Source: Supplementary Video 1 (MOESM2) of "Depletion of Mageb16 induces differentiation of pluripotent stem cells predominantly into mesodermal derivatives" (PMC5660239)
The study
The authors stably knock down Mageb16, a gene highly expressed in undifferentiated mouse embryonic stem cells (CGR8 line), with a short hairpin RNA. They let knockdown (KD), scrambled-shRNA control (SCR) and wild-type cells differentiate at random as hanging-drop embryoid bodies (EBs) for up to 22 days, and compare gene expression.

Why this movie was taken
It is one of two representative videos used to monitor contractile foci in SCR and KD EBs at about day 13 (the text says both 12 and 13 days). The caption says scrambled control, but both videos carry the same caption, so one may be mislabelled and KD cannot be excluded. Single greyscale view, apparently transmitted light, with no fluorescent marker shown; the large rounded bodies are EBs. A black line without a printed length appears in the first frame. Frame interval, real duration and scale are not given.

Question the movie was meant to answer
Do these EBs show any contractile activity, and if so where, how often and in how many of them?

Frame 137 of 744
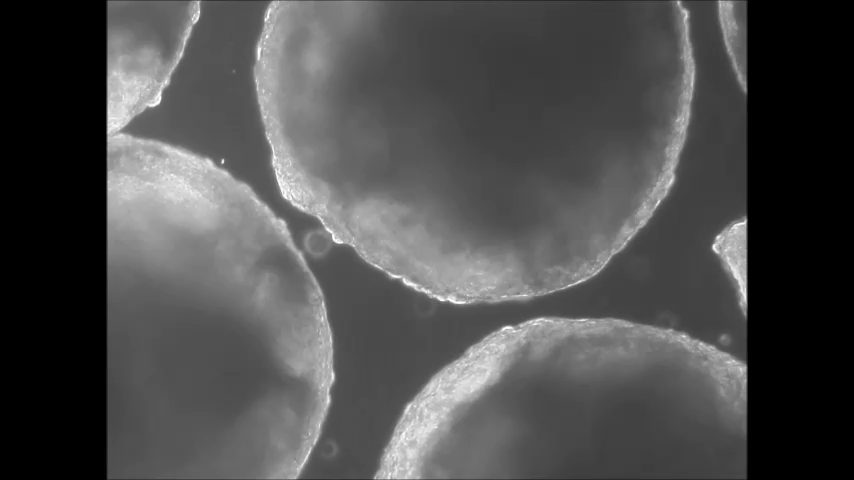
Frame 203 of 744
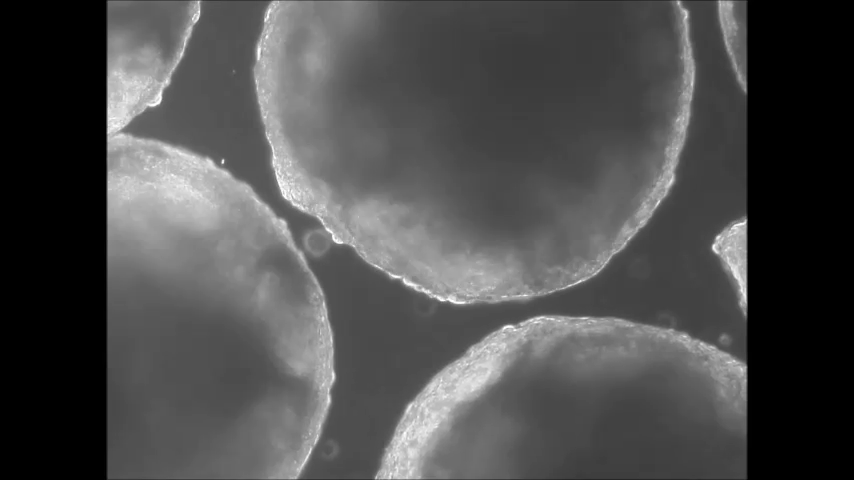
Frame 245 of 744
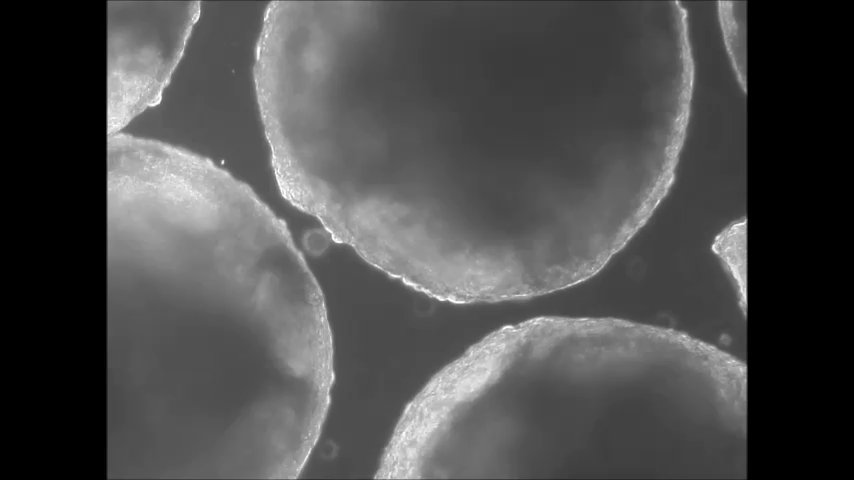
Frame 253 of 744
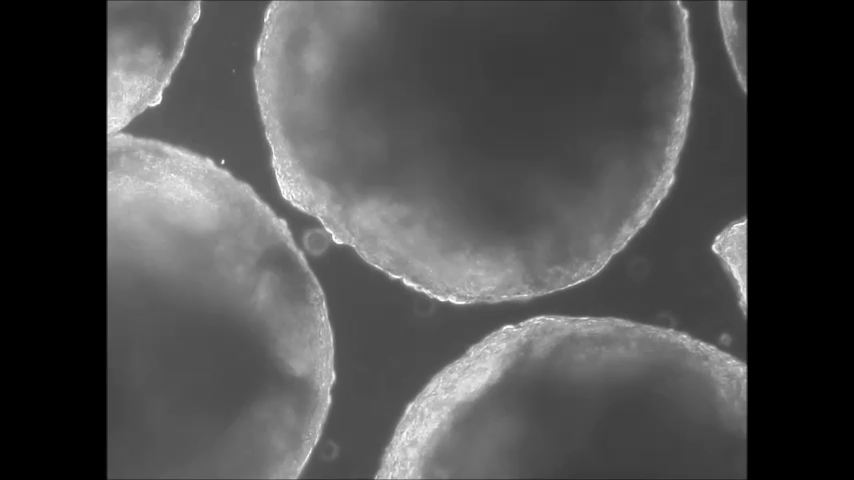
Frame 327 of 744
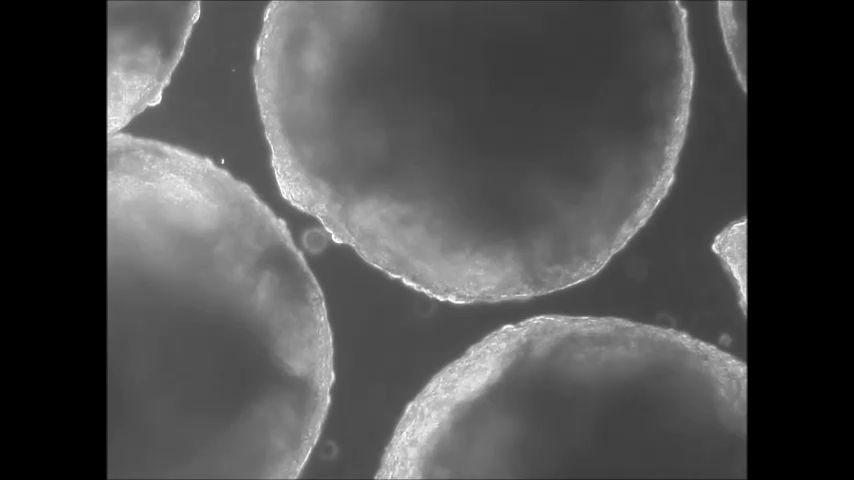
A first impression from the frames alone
The extra beat of each close pair appears to reset the lower body's pacemaker. The notes time the close pairs at 127/137, 213/221, 389/397 and 681/689, and the beats that follow at 165, 245, 423 and 715. Counted from the second beat of each pair, the next beat comes after 28, 24, 26 and 26 frames, one ordinary cycle. Counted from the first beat it comes after 38, 32, 34 and 34. The isolated short intervals (269 to 287, 315 to 335) are also followed by ordinary ones (28 and 26). A second focus that left the main pacemaker undisturbed should let the main rhythm continue on time, about 26 frames after the first beat. The summary left a second focus or an early extra beat equally open. The full reset, with a nearly fixed coupling of 8 to 10 frames, favours an early beat that invades the pacemaker, such as re-entry or calcium-driven afterdepolarisation. A second focus coupled to the first is still possible. The timings come from the frames; the mechanism is inferred.

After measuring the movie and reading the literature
An extra beat seems to restart the clock
In one beating ball of mouse stem-cell-derived tissue, four beats were each followed almost at once by a second full beat, and in three of the four (the fourth is unclear) the next beat then came one ordinary interval after that second beat, as if the tissue's clock had restarted.

First, what cannot be shown: the cause. No voltage, calcium or drug data exist, and a beat lasts only one or two samples, so the origin of the extra beat cannot be located.

Embryoid bodies with heart muscle beat on their own, so their rhythm shows how an immature pacemaker behaves. I tracked the lower body's wall in every kept frame. It beat 29 times, with four close pairs where the first reader placed them.

The second beat of each pair is a real contraction: the same wall moves the same way, at full size, after coming to rest, so it is not rebound. A recording fault is unlikely, because the neighbouring body keeps ordinary 24-28-frame intervals across each pair, and neighbours' beats show no fixed lag to the pairs.

Second beats come 8-10 frames after the first. The next beat then follows after 28, 24, 26 and 26 frames, against 28, 24, 30 and 26 before the pair. A restarted clock misses by 1.9 frames, an undisturbed clock by 7.8. Three of four pairs show this clearly. The third (389/397) does not: its two errors are similar, and if the following, longer cycle is the yardstick it favours no reset. An undisturbed but wandering clock would make reset look better in 3.5% of simulations. So reset is likely, about 75%, for this one body.

Two parts of the original reading fail. The isolated 20- and 21-frame intervals belong to a continuous ordinary spread and test nothing. And reset with fixed coupling disfavours only an independent second focus; it does not choose between re-entry, an afterdepolarisation, a pacemaker firing twice, or a focus triggered by the first beat. If the pacemaker simply fired twice, the 'reset' is trivial. Hidden fast firing with exit block was tested and not supported.

In the other movie one focus beats 12 times without a pair, and the method recovers pairs injected there (11 of 11 at each spacing), so that absence is real over frames 31-509; later frames drift too much. Both movies carry the control caption, so nothing follows about Mageb16.

The source paper mentions foci in one sentence and analyses no rhythm (figures; supplement in 13, 38). Clock shifting of stem-cell heart spheroids by imposed pulses is known (PMC12900431). What is left is a spontaneous example in one mouse embryoid body: four events, unknown frame rate, modest interest. Fast voltage and calcium imaging of many pairs over varied couplings would decide it.

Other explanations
1) Independent second focus leaving the main clock alone: predicts next beat 16-22 frames after the second and variable coupling; seen 24-28 and 8-10. Wander alone could mimic reset (3.5% of simulations). About 8%. 
2) Second focus triggered by the first and able to reset it: fits; not separable. Sub-case of the favoured class. 
3) Pacemaker double firing, where 'reset' is trivial: fits; not excluded. Sub-case. 
4) Hidden fast pacemaker with exit block (multiples of about 8.7 frames): no quantisation (P=0.72), no small beats at missing times. Under 5%. 
5) Elastic rebound: second jerk has the same direction and at least 0.85 of the first's size, after return to near baseline; rejected. 
6) Dropped or spliced frames: left body's interval across each pair is 24-28 frames, in its ordinary 22-33 range; rejected. A splice in quiet tissue is made unlikely, not impossible. 
7) Pull or trigger from a neighbour: second beats lag the left body by 15.3, 18.6, 7.7, 11.8 and the central body by 32, 60, 26, 16 frames, no fixed lag. But all lower-body beats show some uneven phase in the left body's cycle (R=0.37, n=28; not tested against slow rate drift), so weak coupling between bodies is not excluded. 
8) Chance pattern in an irregular rhythm, picked after the fact: about 12%.

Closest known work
PMC12900431 (opened), nearest: phase-response curves of spontaneously beating human iPSC cardiomyocyte spheroids under light pulses. Same: a beating stem-cell cardiac sphere has its clock shifted by an out-of-phase stimulus and the cycle is re-established; it cites earlier chick and dog work. Differs: human, imposed stimuli, voltage imaging; pulses before the discontinuity (0.38-0.71) delay the beat or do little, whereas here spontaneous full extra beats fall at phase 0.27-0.36. 
PMC3433449 (opened by passages): afterdepolarisations in CPVT patient iPSC cardiomyocytes; 8% of control cells also cycle calcium abnormally. Human cells; no reset analysis in the passages read. 
PMC6042741 (opened by passages) and PMC8091699 (opened by passages): automaticity of mouse ESC cardiomyocytes; no pairs or reset in the passages read. 
PMC8178324 (not opened, abstract only): interbeat intervals of cardiomyocyte clusters. 
Left as new: only that the pairs arise spontaneously in an unpaced mouse embryoid body.

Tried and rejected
Exit-block quantisation (P=0.72). Neighbour-triggered extra beats (no fixed lag). Splice/dropped frames, with the left body as clock. Elastic rebound or a different moving region (a check gave pattern correlations 0.88-0.97 for second beats using a cruder baseline, a check gave 0.97-1.00). Hidden small beats (largest unexplained excursion 0.06 of a beat, apart from 545). The two isolated short intervals as extra tests. Return against coupling plot: coupling range too narrow. Following interval as yardstick: supports reset for pairs 1 and 2, opposes it for pair 3, unavailable for pair 4.

